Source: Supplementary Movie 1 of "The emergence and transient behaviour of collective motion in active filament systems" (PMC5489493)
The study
The authors use purified proteins, not cells. Actin filaments from rabbit skeletal muscle lie on a coverslip coated with the non-processive motor fragment heavy meromyosin (HMM). When ATP is added, the motors propel the filaments over the surface. The authors ask how filament motion becomes organised at high density.

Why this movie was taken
It looks at an early time, about 3 min after ATP, at about 5.7 filaments per µm², slightly above the critical density of 5 per µm² known from earlier work. Filaments were prepared without pre-alignment. Bright signal is fluorescently labelled filaments (Alexa Fluor 488 phalloidin); in these dense assays they are generally mixed with unlabelled, invisible ones. Both panels appear to show the same field: left with coloured marks, right without. The meaning of individual colours is not stated. Printed labels start at t = 0 s; the last frame is labelled as an overlay of 28–38 s, not a single time point. The bar has no printed length; the matching figure gives 50 µm.

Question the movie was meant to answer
How do neighbouring filaments move relative to one another at this early time, and does any relationship between them change?

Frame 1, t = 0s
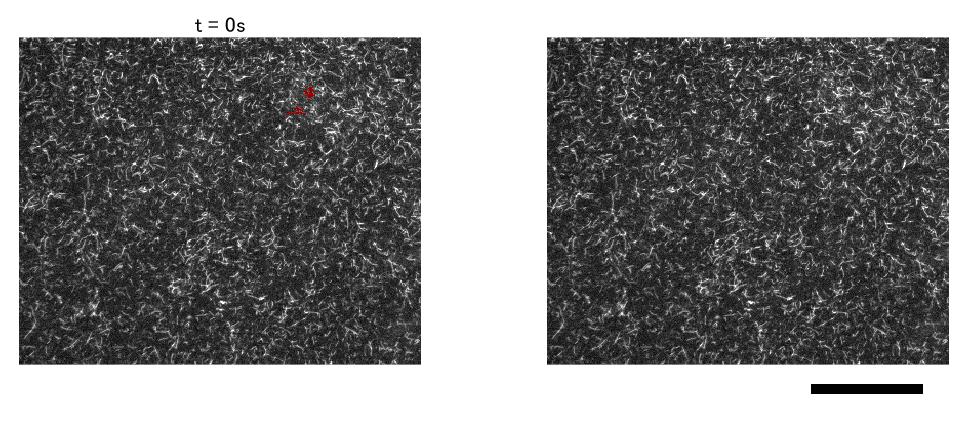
Actin filaments and heavy meromyosin form a minimal active system here, with no cell to steer it. Each HMM head fixed to the glass binds actin, makes an ATP-driven power stroke and lets go. Because HMM is non-processive, a filament keeps gliding only because many heads act on it in turn. Actin is polar, so each filament should travel with its pointed end leading, though a still image cannot show which end that is. Its thermally bending tip finds the next motors, so an isolated path wanders; collisions with neighbours can also turn it, and at high density many weak turns could add up to shared direction. The experiment asks whether that has begun about 3 min after ATP, just above the critical density.

The population still looks essentially disordered: labelled filaments, mostly a few micrometres long, lie straight, bent or hooked at many angles, with no field-wide alignment or obvious lanes. Their density is already uneven, although unlabelled filaments probably fill some of the apparent gaps, so many collision partners may be invisible. The authors mark two spots about 10 µm apart, each about 5 µm across, so probably small groups that they call 'seeds'. Both sit in one of the densest patches of the field, where collisions should be most frequent. Whether they move together, oppositely or independently cannot yet be judged.

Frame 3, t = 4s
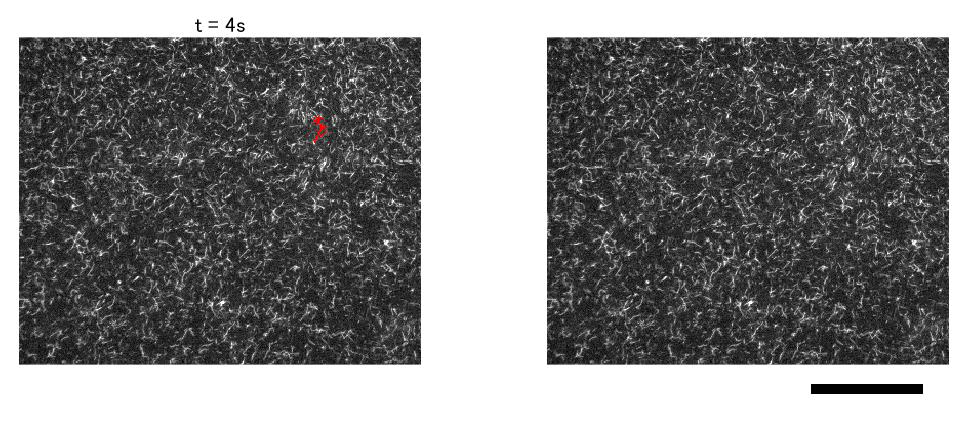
The two marked groups have converged and now travel as one, which suggests that encounters between them, and with neighbours, turned them onto a shared heading. They start about 10 µm apart and approach along clearly different directions, are nearly touching by 2 s, and form a single continuous patch about 12 µm long at 4 s. That patch sits 12–16 µm from the starting positions, so the groups progress at roughly 3–4 µm/s, a plausible pace for HMM with ample ATP.

The joint heading after contact does not lie between the two approach paths but beyond them, so a single pairwise alignment is unlikely to have set it. Several small deflections, some by unlabelled filaments in this crowded patch, probably did. In other work, single collisions between gliding actin filaments show only a slight polar bias (PMC11129142), so repeated encounters would be needed. Whether the groups aligned or merely crossed depends on whether they stay together. Elsewhere filaments have rearranged within seconds but remain disordered, so any visible order is local.

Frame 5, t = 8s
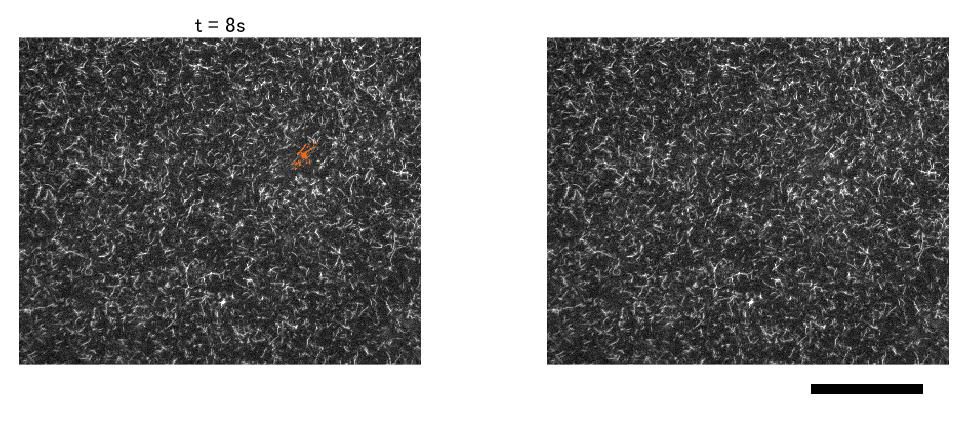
The marked filaments stay together for another 4 s and turn as they go, which favours alignment over a brief crossing. The group advances about 14 µm, roughly 3.5 µm/s and close to its earlier pace, so HMM keeps driving it without an obvious stall. Its heading swings by about 45° from the one it had just after the meeting, and the strands, which made a kinked patch at 4 s, lie mostly along one diagonal by 8 s, close to the new direction of travel. Turning and moving together implies that many members share polarity, not just orientation.

The group is not tightly bundled: its ends fray and it lengthens somewhat. Slightly different gliding speeds, divergent headings or newly marked neighbours could each explain this. With no bundling protein mentioned, repeated weak collisions, some with unlabelled filaments, are probably what steer and hold the heading, while thermal wandering of the tips works against it. A denser patch of filaments now lies some 15 µm ahead of the group and may help to deflect it. The other surrounding filaments still point in many directions.

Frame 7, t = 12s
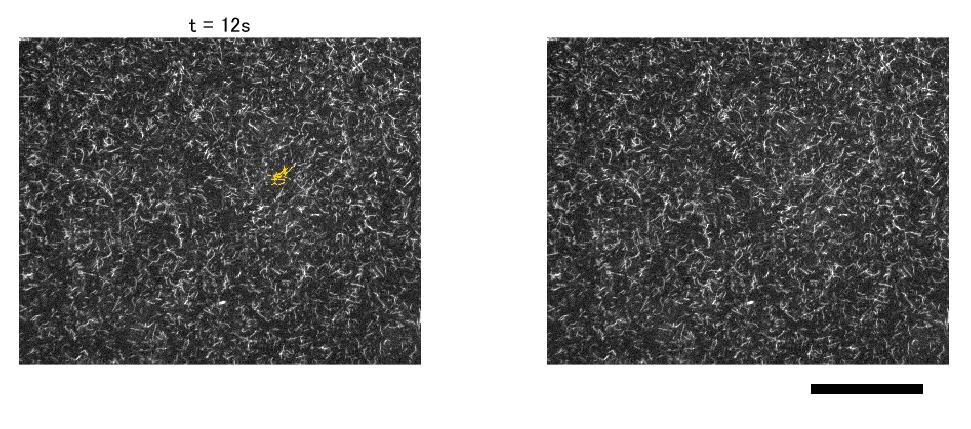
The marked group is still gliding together, now for about 8 s after its members met, so the shared polarity has outlasted the collision. It advances another 14 µm or so at about 3.5 µm/s, on a heading that has bent about 20° further in the same sense and then holds steady. A bright clump elsewhere stays put, probably an aggregate or stuck filaments, so this motion is gliding by HMM, not stage drift.

Inside the group, the filaments keep rearranging. They gather to about 13 µm at 10 s, so the earlier stretching was not the start of steady dispersal. By 12 s several leading strands lie nearly parallel to one another but at an angle to the trailing diagonal strand. Because each filament follows its own tip, this may be the front turning together, perhaps deflected by neighbours, some unlabelled; newly marked filaments could look similar. If it is a turn, the group's path should bend further. Unmarked filaments within about 18 µm have now begun to lie roughly along the group's heading, more than elsewhere in the field, so local order is spreading beyond the marks or was always wider than them. Farther away the filaments remain disordered.

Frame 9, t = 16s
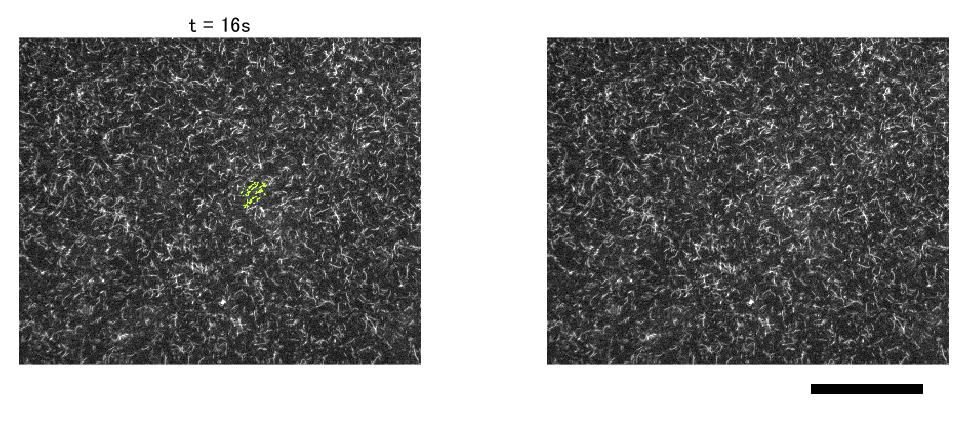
The marked filaments keep moving as one group about 12 s after they met, so their shared polarity persists while the grouping itself loosens. HMM carries them another 14 µm or so at about 3.6 µm/s, with similar steps in each 2 s and little change of heading. The sustained bend I suggested at 12 s therefore did not follow: the differently angled leading strands were probably a brief deflection or a change in which filaments were marked.

By 14 s the group is a scatter of short pieces at mixed angles, and by 16 s many lie side by side along a diagonal close to the direction of travel, separated by gaps. Either the filaments realigned through further weak collisions, or others joined and left, since individuals cannot be followed through the marks. At 14 s, while the marked pieces are mixed, the unmarked filaments around them lie mostly along the group's heading, so neighbours may help it keep direction. An elongated zone of denser signal, roughly 45 µm long, now runs through the group and off to one flank. The marked filaments therefore look like part of a loose flock rather than a bundle. The wider field remains disordered.

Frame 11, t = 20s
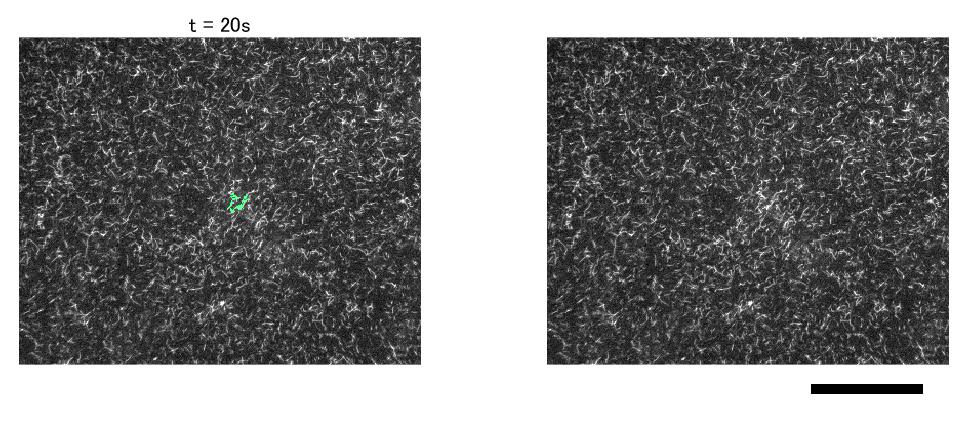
The group still advances, now about 16 s after its members met, but it has slowed and become more crowded. Its centre moves only about 8.5 µm in 4 s, at about 2.2 µm/s in both steps against about 3.5 before, while the density of labelled filaments around it rises to about 1.8 times the field's typical value by 20 s. ATP shortage should slow the whole field, yet the surrounding filaments still rearrange within 2 s. Crowding could slow the group if filaments block or deflect one another; alternatively, members converging from behind, joining or leaving could shift its apparent centre without any filament gliding more slowly.

The packing also changes: the side-by-side strands of 16 s give way to a looser patch by 18 s and to a compact, roughly V-shaped patch about 10 µm across at 20 s, with arms nearly at right angles. Proximity has therefore outlasted parallel packing, so I would call shared polarity within the marks only partial. Unmarked neighbours at 20 s nonetheless lie within about 20° of the group's heading, so local order reaches beyond the marked filaments. The wider field remains disordered.

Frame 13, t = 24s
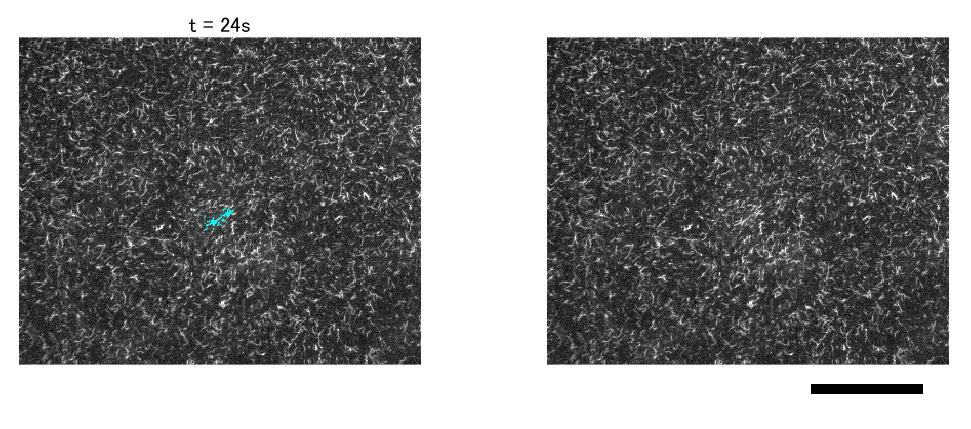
The marked group has realigned, so the V-shaped patch at 20 s looks like a passing disturbance, not the start of scattering. By 22 s its filaments lie mainly along one diagonal, and they still do at 24 s, close to the direction of travel. Yet the group advances only about 10 µm in two similar steps, roughly 2.6 µm/s, little more than before and still below its early pace. Parallel packing has therefore not restored its speed, which argues against diverging headings as the main reason for the slowing. The patch is still unusually dense, so crowding, or exchange of members that shifts the apparent centre, remains a better guess.

The group also lengthens from about 10 to 16 µm. Filaments from the V's arms could have been turned into line by weak collisions, or aligned neighbours could have joined while misaligned ones left. Without the marks, several short filaments run nearly parallel here, so the order is not just an effect of the marking. Neighbours up to about 18 µm away are also biased toward this direction, though less tightly. Farther off, headings remain mixed.

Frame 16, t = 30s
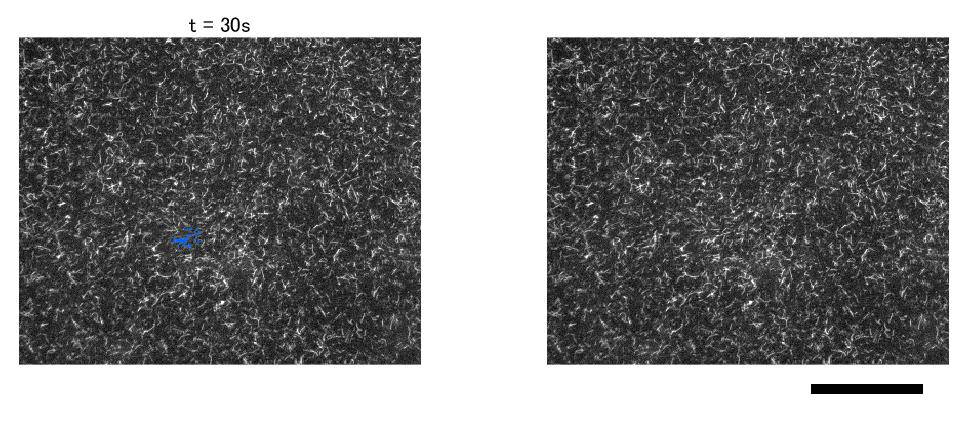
The marked filaments still glide as one loose group, about 26 s after they met, and keep a common direction although their outline changes. The single diagonal gives way by 26 s to a broader cluster and by 28 s to a rounded patch of short marked pieces. Without the marks, however, the filaments there still run mostly close to the direction of travel at 26, 28 and 30 s, and so do many neighbours around them. The local order has thus become wider and less compact, not lost. By 30 s the thickest marked strands again point forward.

The group covers about 18 µm, first at roughly 2.5 µm/s and then at about 4 µm/s between 28 and 30 s, while its heading begins to bend in the same sense as before. The orientation hardly changes as the pace picks up, so alignment does not explain it; the labelled signal around the group has thinned by then, which fits less crowding, though changing membership could also shift the centre. Weak collisions among neighbours, rather than fixed packing, probably keep the members together. The field as a whole shows no general order.

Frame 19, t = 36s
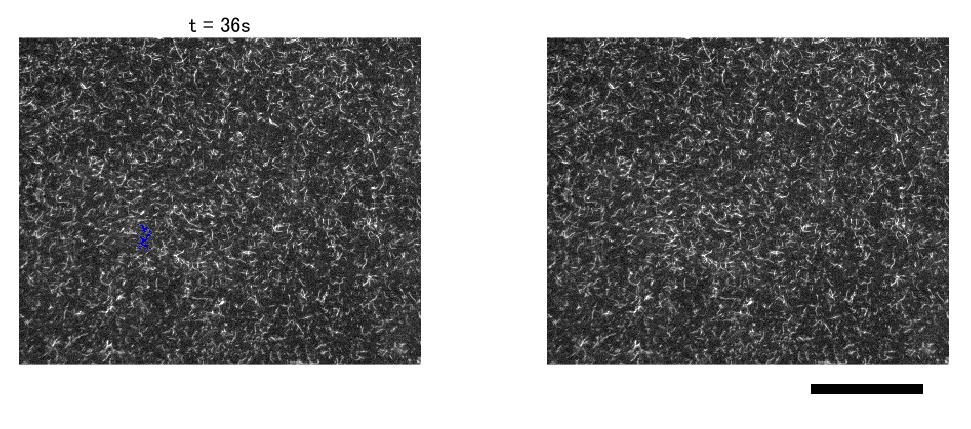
The group keeps its company about 32 s after its members met, but it turns and its internal alignment breaks down. HMM first carries it about 8 µm per 2 s, roughly 4 µm/s, while the thick leading strands and a trailing strand at 32 s lie near the direction of travel. Its path bends steadily in these steps. By 34 s the filaments splay, with a dense knot of steep strands that is also visible without the marks. By 36 s they form a sparser, narrow, roughly X-shaped patch, stretched about 12 µm across the path, and the last step is only about 3 µm, pointing some 55° from the heading at 30 s.

As at 20 s, the slow step follows a moment of dense packing, here with filaments also splayed across the path, so crowding or collisions within the knot may have held up the group; the surrounding filaments still rearrange, so failing HMM is unlikely. Neighbouring unmarked filaments lie roughly parallel to one another at 34–36 s, but at about 30–45° to the group's new heading, so the marked filaments are turning away from them. Members may be crossing and about to separate; fewer marked pieces would fit some having left. The wider field remains disordered.

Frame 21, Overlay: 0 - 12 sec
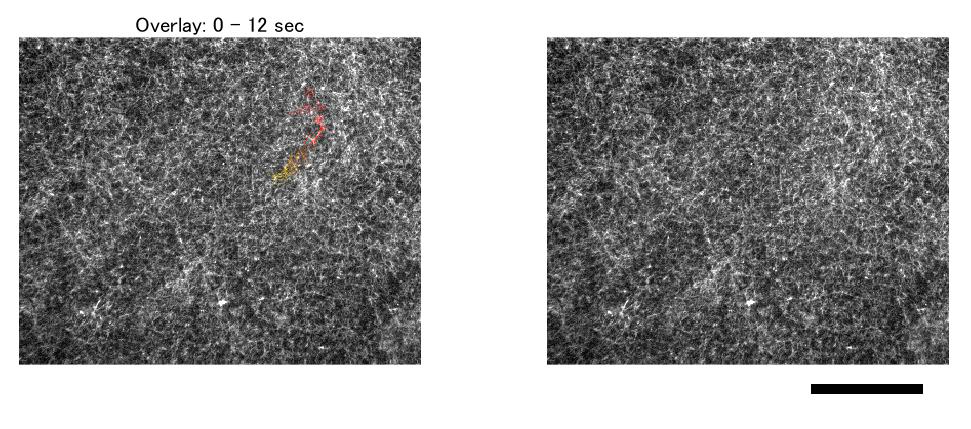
The marked group keeps gliding to the end of the sequence without separating. Between 36 and 38 s it advances about 9 µm, so the short previous step was not lasting HMM failure, but its pieces spread to roughly 17 µm across the path. Progress thus recovers while packing stays poor and the patch is thin, which again separates speed from visible alignment; changing membership could also shift the apparent centre.

The overlay then returns to 0–12 s, stacking successive positions. Two short approaches meet and continue as one curved track about 50 µm long including the group's own length, consistent with progress near 3.5 µm/s. The common track keeps bending after the meeting, roughly 65° between the 2–4 s step and the 10–12 s step, so several small deflections, probably including collisions with unlabelled neighbours, fit better than one turn. Its later strands run side by side, supporting shared travel. Elsewhere, short crossing traces fill the field with only vague brighter regions and no clear lanes. One such region adjoins the track, so the group moves through or with a crowded patch; farther away no general order is visible.

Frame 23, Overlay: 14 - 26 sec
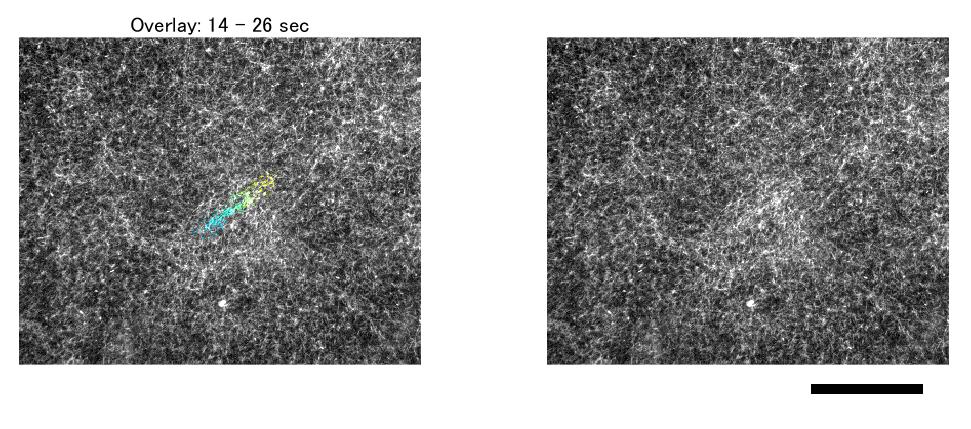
The group's heading has become steadier than its internal order: from 14 to 26 s its filaments share a nearly straight corridor, where the first 12 s gave a sharply curved track. Successive positions overlap along about 45 µm, and the group's centre advances roughly 31 µm, near 2.6 µm/s, slower than before. The corridor stays only about 10 µm wide, narrows in its middle and frays at its leading end, so the looser packing at 18–20 s neither scattered the group nor redirected it.

Small deflections to either side probably cancel, while shared polarity keeps HMM-driven gliding pointed one way. Unmarked filaments also form a broad brighter patch around the corridor, with some streaks roughly parallel to it. In the single frames of this interval that dense patch shifts along with the group in most steps, so the marked filaments probably belong to a larger, denser flock, though stacked traces cannot show each neighbour's direction. Farther away, crossing traces still show no general order.

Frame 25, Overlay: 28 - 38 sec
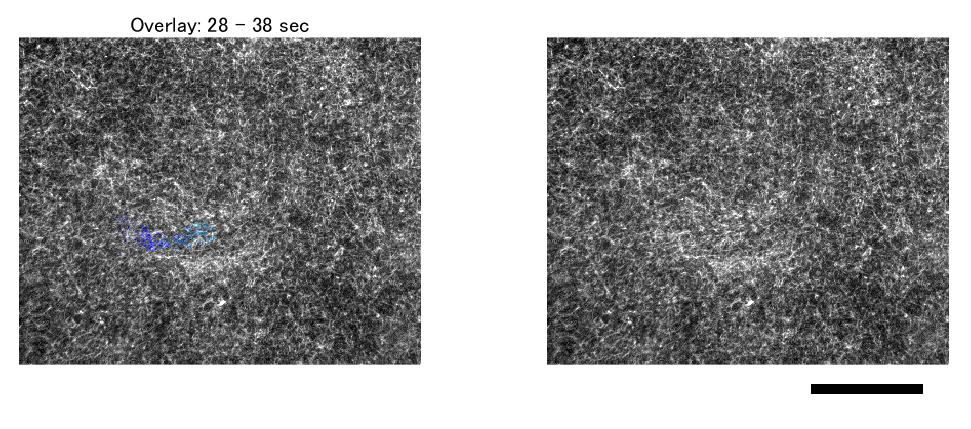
The group has turned as a unit: from 28 to 38 s its filaments leave the earlier straight diagonal and curve, on average, onto a heading roughly 35–40° away, with the path itself swinging by 50–60°, and they do not split into separate tracks. The stacked positions cover about 42 µm and the group's centre advances about 35 µm, near 3.5 µm/s, faster net progress than in the previous interval. The mixed angles at 34–36 s were therefore probably part of this turn, though the track also widens and becomes sparse at its leading end, so cohesion may be weakening.

Unmarked neighbours trace a broad, denser band of curved streaks beside the track, roughly parallel to its earlier part, so the group probably belongs to a larger turning flock, although stacked traces cannot show the neighbours' polarity. In the last frames the marked filaments head partly away from these neighbours. Farther away, traces still cross at many angles. Overall, initially separate filaments came to share a heading, probably through many weak collisions within a crowded, moving patch, before any field-wide order appeared.

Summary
Surface-bound HMM heads take turns pulling on polar actin filaments, so each filament glides behind its own wandering tip, and collisions can turn it. At 0 s the labelled filaments point in many directions. Two marked groups, the authors' 'seeds', lie about 10 µm apart in one of the densest patches of the field; they approach on different headings and merge by 4 s. The merged group then travels together to 38 s, about 108 µm along its path, at roughly 3.5–4 µm/s before 16 s and at 28–34 s, and 2–2.6 µm/s between. The marked pieces change packing: parallel at 16 and 22–24 s, V-shaped at 20 s, splayed at 34–36 s and widely spread at 38 s. Without the marks, however, the filaments around the group's centre lie close to its heading in most frames up to 32 s, and from 12 s many neighbours within about 18 µm are biased the same way. The overlays show a strongly curved track over 0–12 s, a nearly straight corridor over 14–26 s and another turn over 28–38 s, beside a denser band of curved, roughly parallel neighbours. Shared headings probably arise from many weak collisions, including some with unlabelled filaments. The field as a whole stays disordered.

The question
The movie answers this partly. Most neighbouring filaments cross at many angles throughout, but the relationship between the marked ones changes: they approach separately (0–2 s), join by 4 s and then share a direction of travel through 38 s, as the 0–12 s overlay shows best. The shared direction is more durable than the packing and is partly shared by unmarked neighbours. The splayed, widened front at 34–38 s, heading away from those neighbours, may mean that the group is beginning to disperse, but the movie ends before showing this. Individuals cannot be followed through the marks, so alignment at collision, exchange of members and the authors' choice of filaments cannot be fully separated.

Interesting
First, the group's heading rotates in one sense by roughly 160°, mostly in the first 12 s and again after 26 s. This could be an early swirl, guidance by denser neighbours, or a chiral bias from actin's helix. My confidence is low with one group; measuring turning sense across many groups and isolated filaments would test it.

Second, the group holds together while its packing changes. It may be a moving region of shared polarity that filaments enter and leave, rather than a fixed set. My confidence is moderate: the paper's second movie, described as recruitment and loss, follows one filament leaving the edge of a larger cluster and another turning into an aligned stream. Sparse two-colour labelling with faster imaging would measure residence times here, and polarity-marked filaments would test shared direction.

Third, the group is always at an unusually dense spot, about 1.5–1.8 times the typical labelled signal, and it advances more slowly after denser moments, whereas its speed shows no link to how parallel its filaments are. Crowding may hinder gliding, or converging members may shift the apparent centre. Near the onset of order, dense ordered clusters in a sparse disordered background are expected from other work (PMC7749307), so local crowding may nucleate order, or aligned motion may gather filaments. My confidence is low to moderate, since unlabelled filaments hide true density. Labelling all filaments and asking whether density or alignment rises first would separate these.

